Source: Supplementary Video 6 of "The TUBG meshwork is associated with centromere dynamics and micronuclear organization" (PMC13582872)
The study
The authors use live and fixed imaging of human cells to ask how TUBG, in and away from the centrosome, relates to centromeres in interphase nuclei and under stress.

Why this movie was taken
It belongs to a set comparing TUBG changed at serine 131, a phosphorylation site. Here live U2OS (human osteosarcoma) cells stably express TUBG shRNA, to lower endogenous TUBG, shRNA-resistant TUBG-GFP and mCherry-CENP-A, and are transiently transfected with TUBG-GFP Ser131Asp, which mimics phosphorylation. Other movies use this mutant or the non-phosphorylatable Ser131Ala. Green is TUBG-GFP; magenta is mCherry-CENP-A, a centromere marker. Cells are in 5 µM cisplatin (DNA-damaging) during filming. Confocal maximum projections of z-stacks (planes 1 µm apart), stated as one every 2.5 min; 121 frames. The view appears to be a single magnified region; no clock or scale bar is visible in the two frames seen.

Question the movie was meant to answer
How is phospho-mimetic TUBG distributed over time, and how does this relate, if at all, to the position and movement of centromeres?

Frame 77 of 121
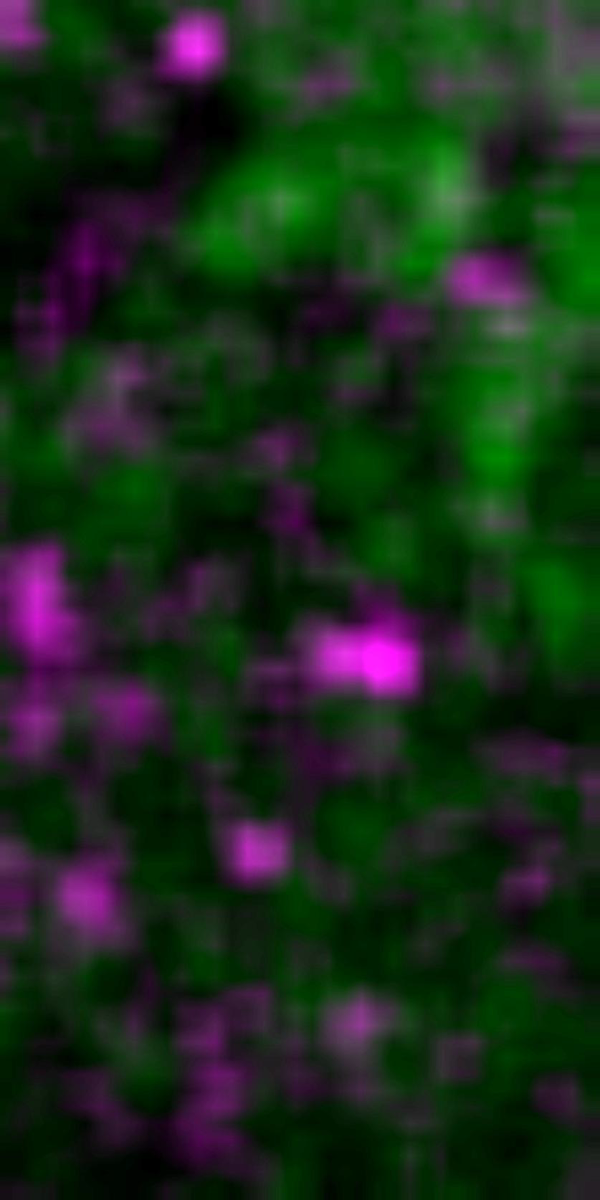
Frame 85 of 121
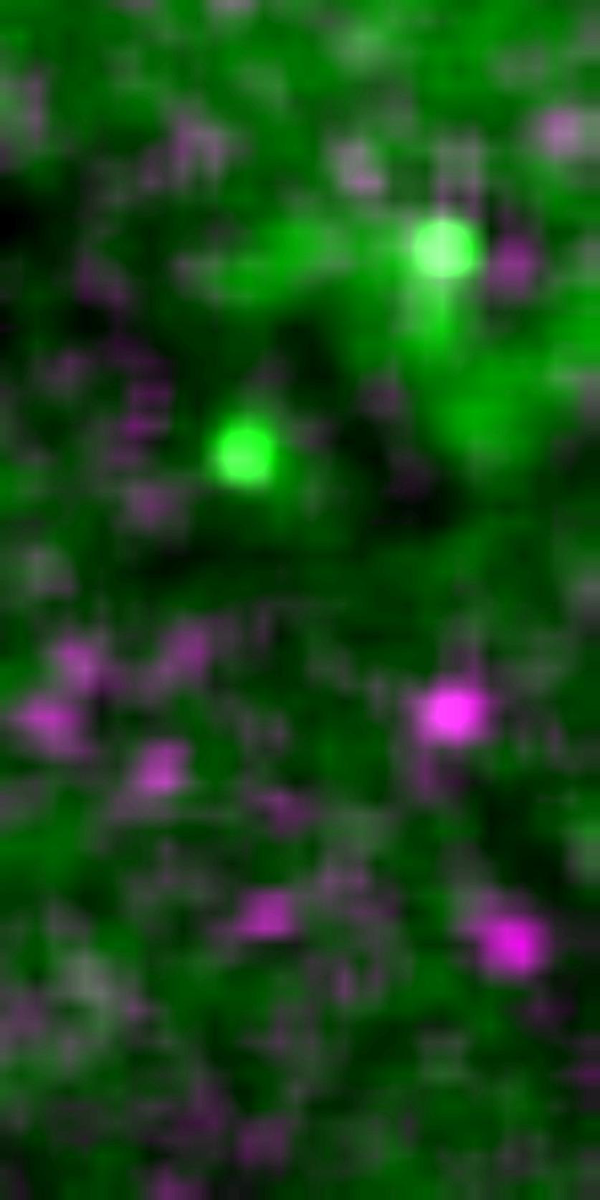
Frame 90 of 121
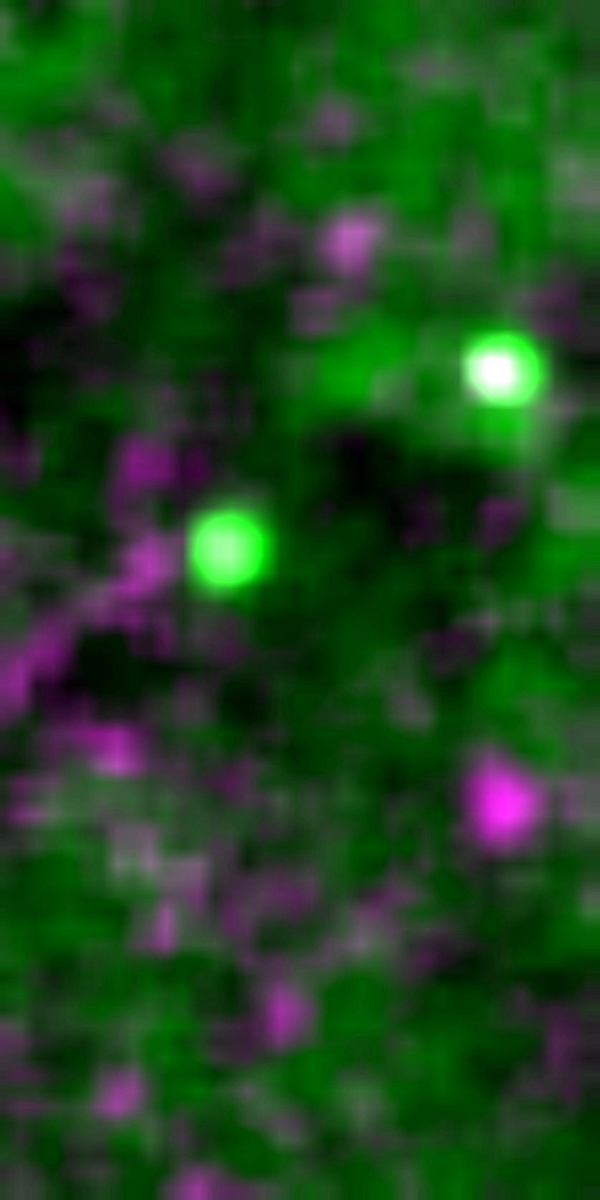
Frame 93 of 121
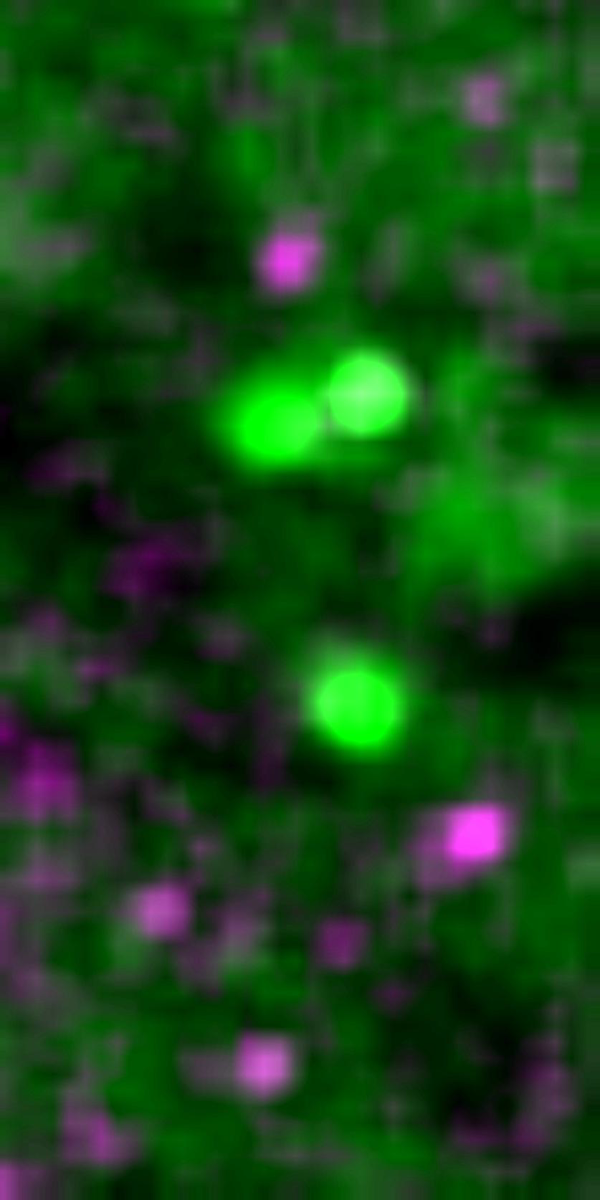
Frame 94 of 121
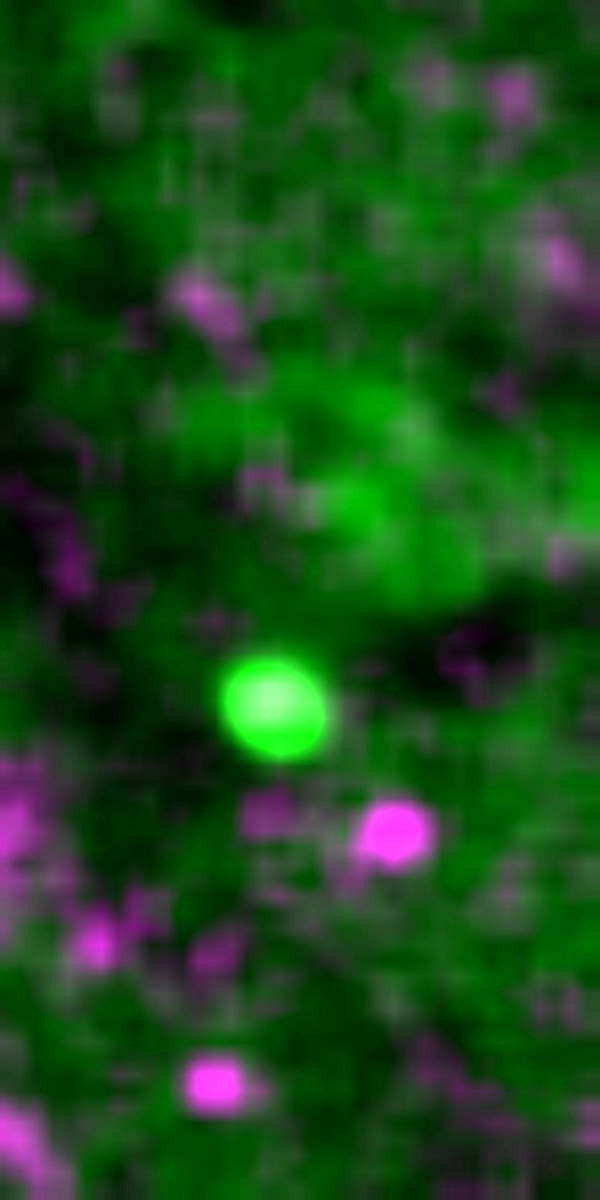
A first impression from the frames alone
Compact round TUBG bodies appear late and enlarge while the diffuse TUBG pool also rises. No compact TUBG focus is visible in this region for about 190 min. One then appears faintly, brightens and enlarges, a second follows, and three are present by frame 93, while the diffuse TUBG-GFP around them increases. A simple transfer of a fixed pool into foci would drain the surroundings. Appearance once the pool is rising is what a concentration threshold would give, as in condensate or aggregate nucleation. Phospho-mimetic Ser131 could lower that threshold, or cisplatin stress could raise TUBG level or assembly. Alternatives are bodies entering the imaged volume, extra centrosomes, or overexpression from the transient plasmid. Unequal sizes and rising number favour assembled foci, but that identity is inference.

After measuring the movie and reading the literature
Gamma-tubulin spots form late; no threshold shown
In one cell expressing a phosphorylation-mimicking gamma-tubulin, bright round spots appear and brighten about three hours into filming, as the paper already reports, but the surrounding haze was just as bright, without spots, at the start, so the movie does not show a concentration threshold.

The tests that could settle this cannot be run: raw z-stacks, untreated or matched wild-type cells, FRAP and markers are missing, and the Fig. 6 image was not available. What follows concerns one cell, with one further Ser131Asp cell for comparison.

The first reader saw compact TUBG bodies appear late, enlarge and multiply as the diffuse pool rose, and suggested a concentration threshold. Appearance is confirmed. No pixel in frames 1-77 exceeds 163 in green, and clipped pixels start at frame 79. Body A emerges at frames 76-78, a second by 82, and three are in view at 93. Fits that allow for clipping raise A's amplitude from 155 to about 350-390, while its reliable widths stay within those of CENP-A spots. It brightens; enlargement is not established, although later bodies may be larger. Only one body remains at frame 94, so movement also changes number.

The threshold reading is unsupported. Masked haze was 54-59 without bodies at frames 1-5, fell to 23, was 50-58 at onset, and reached 103 by the end. A cytoplasm-like zone enters the crop, so neither trend cleanly measures expression.

Video 5 shows a second Ser131Asp cell in full. Sampled foci rose from 0 to 51 and fell to 3, with haze between 8.1 and 9.7. Against my reading, that haze correlates weakly with focus number (0.52), as does haze in Ser131Ala (0.39). A modest real contribution is possible. Reversal was seen in 1 of 2 Ser131Asp cells.

What the bodies are remains inferred. Red signal inside them suggested vesicles or trapped material, but in 179 unsaturated Video 5 foci red scales with green, so bleed-through may explain most of it. Vesicular or aggresome-like bodies stay a rival without direct support. Fifty-one foci are too many for extra centrosomes. Cisplatin, plasmid expression and light exposure cannot be separated.

The paper already reports the formation of these foci and scores them in 26% of 169 Ser131Asp and 2.7% of 255 Ser131Ala cells. The nearest other paper opened, PMC6214090, describes cytosolic gamma-tubulin foci that seed gamma-tubules. What is left as new is a small negative: within this movie, haze at focus onset was no higher than earlier, when no foci were present. The observation is partly confirmed, the interpretation is not supported, and the interest is low.

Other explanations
Identity and origin, approximate shares with the 60% above: 
1. Pre-existing bodies entering the crop or imaged depth, about 15% for body A and more for later ones. FOR: large jumps, 3 to 1 bodies between frames 93 and 94, bodies arriving at the crop edge after frame 101. AGAINST: gradual brightening of A; cell-wide wave in Video 5.
2. TUBG-GFP collected in vesicles, lysosomes or aggresome-like bodies, about 20%. FOR: scattered motile cytoplasmic bodies. The red-channel signal in bodies first looked like support, but the check in Video 5 weakens it: among 179 unsaturated cytoplasmic foci red rises with green (median 10, 16, 28, 44 over successive green bins, Spearman 0.48; ratio median 0.16), as bleed-through would. Spread within bins, and R/G swings of 0.15-1.25 in Video 6 with green clipped, leave real red cargo possible but unproved. No marker.
3. Extra centrosomes or their fragments, about 5%; 51 foci, mostly lost later, argues against.
Drivers (separate question, all untested): plasmid expression (FOR: late haze rise in Video 6; AGAINST: near-flat haze and later loss in Video 5), cisplatin time, and light exposure. Both Ser131Asp cells were in cisplatin.
Display clipping alone explains apparent enlargement but not appearance (under 3%).

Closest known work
PMC13582872 (source, opened): nearest; same movie and foci, reports formation and mutant dependence. What is left as new is only the negative comparison of haze with focus onset. PMC6214090 (opened, passages): gamma-tubules nucleate on cytosolic gamma-tubulin foci with pericentrin and GCPs, and gamma-tubules were first described on overexpression; same kind of structure, no Ser131Asp time course or threshold. PMC7690915 (opened, passages): meshwork review; no focus time course found. PMC4118101 and PMC6123723 (abstracts only): Ser385 phosphorylation and mitochondria; different questions.

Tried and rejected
Red signal as evidence of non-TUBG cargo: weakened, because red scales with green in unsaturated Video 5 foci. Area growth as enlargement: rejected because of clipping. Fusion or fission at frames 91-94: rejected, identity not trackable. Video 6 as an unrotated fixed crop of Video 4 or 5: not found (0.28 or less, against 0.976 for a true crop). Perfectly flat haze in Video 5: narrowed to 8.1-9.7 with correlation 0.52. Literature searches found no gamma-tubulin threshold paper, a limited title and abstract search.

